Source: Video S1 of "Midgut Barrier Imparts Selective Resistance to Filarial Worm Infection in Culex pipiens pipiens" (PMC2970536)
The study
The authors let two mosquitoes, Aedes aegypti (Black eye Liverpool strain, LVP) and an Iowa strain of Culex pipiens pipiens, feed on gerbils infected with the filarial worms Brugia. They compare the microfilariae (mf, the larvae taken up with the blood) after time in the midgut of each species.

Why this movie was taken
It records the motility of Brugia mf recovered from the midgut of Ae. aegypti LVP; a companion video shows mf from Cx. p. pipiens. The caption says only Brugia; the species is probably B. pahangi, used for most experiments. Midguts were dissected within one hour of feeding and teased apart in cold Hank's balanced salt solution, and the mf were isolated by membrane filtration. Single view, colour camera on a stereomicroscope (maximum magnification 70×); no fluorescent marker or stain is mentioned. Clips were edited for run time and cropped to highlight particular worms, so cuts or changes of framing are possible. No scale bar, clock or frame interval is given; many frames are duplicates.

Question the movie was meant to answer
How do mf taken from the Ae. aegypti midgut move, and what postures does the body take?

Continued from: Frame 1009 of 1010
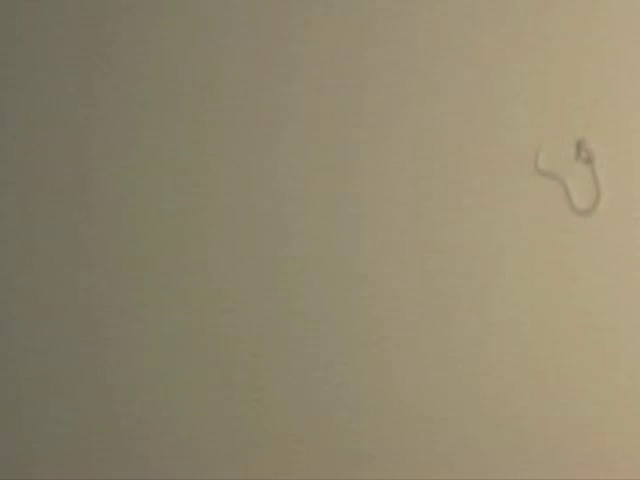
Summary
A Brugia microfilaria bends when body-wall muscle shortens one side, probably against internal fluid pressure and an elastic cuticle that help restore its shape. Times are frame numbers because the real interval is unknown. The larva alternates between two modes. In its fast beat (1–255, about 355–625 and about 757–915) it closes and re-opens a bend about every six frames, and the main bend keeps changing sides, probably through alternating opposed muscle plus some rolling. One end makes the large strokes and swings the rest of the body. In its slow mode (257–345, 631–755 and from about 915) it coils, and its outline changes about half as much or less from view to view. These coils form at the large-stroke end, and in the first two episodes the loops pass along the body and unwind at the fainter end (by 343, 725 and 813). The last coil takes in almost the whole body (937), reopens (by 1003), and is followed by a bend that shifts slightly along the body (1009). By the end the larva has moved about three-quarters of a body length, mostly while beating. A blurred particle nearby moves much less, so swimming probably contributes, though local flow cannot be excluded.

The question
This larva moves by vigorous, regular thrashing broken by slow coiling, and its whole body is supple. It adopts hooks (1, 256), broad arches and S-like waves (433, 598), loops with free arms (289, 316), compact coils (663, 937) and nearly straight postures (346, 605, 895). No region stays rigid: each half coils and straightens, and persistent coils reopen (343, 813, 1003). The movie therefore answers clearly for this individual, but only partly for microfilariae from Ae. aegypti midguts generally, because one edited clip features one worm. It gives a beat in frames, not in seconds. The companion clip of one larva from the Culex midgut looks very different: its body lies nearly straight or sharply kinked for long stretches and changes outline less than a tenth as much between views. Two worms cannot establish a species difference, and neither clip tests whether flexibility lets a larva cross the midgut wall.

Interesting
First, the larva switches between a fast beat and slow coiling. This could mean two motor programmes sharing the same muscles; I am moderately confident, since the switch is abrupt and repeated, but self-crossing or a sheath might help hold a coil. Calcium imaging of muscle, if feasible, or comparing sheathed with exsheathed larvae would test it. In other studies most Brugia keep the sheath until after crossing the Aedes midgut [PMC5319744].

Second, coils start at one end and pass along the body to the other (257–343, 631–813). A slow wave of muscle contraction may travel along the body; confidence is moderate, because the ends can be followed through the first passage but a clump briefly hides them in the second. Continuous high-speed, two-angle imaging with curvature tracking would test it.

Third, one end makes the broad strokes while the other carries small kinks (199, 472, 871). This could reflect head–tail differences in muscle, nerve supply or stiffness, or drag from a sheath. Confidence is moderate for the difference and low for its cause, because head and tail cannot be identified. Nuclear staining to identify the head, followed by curvature measurements in many larvae, would help.

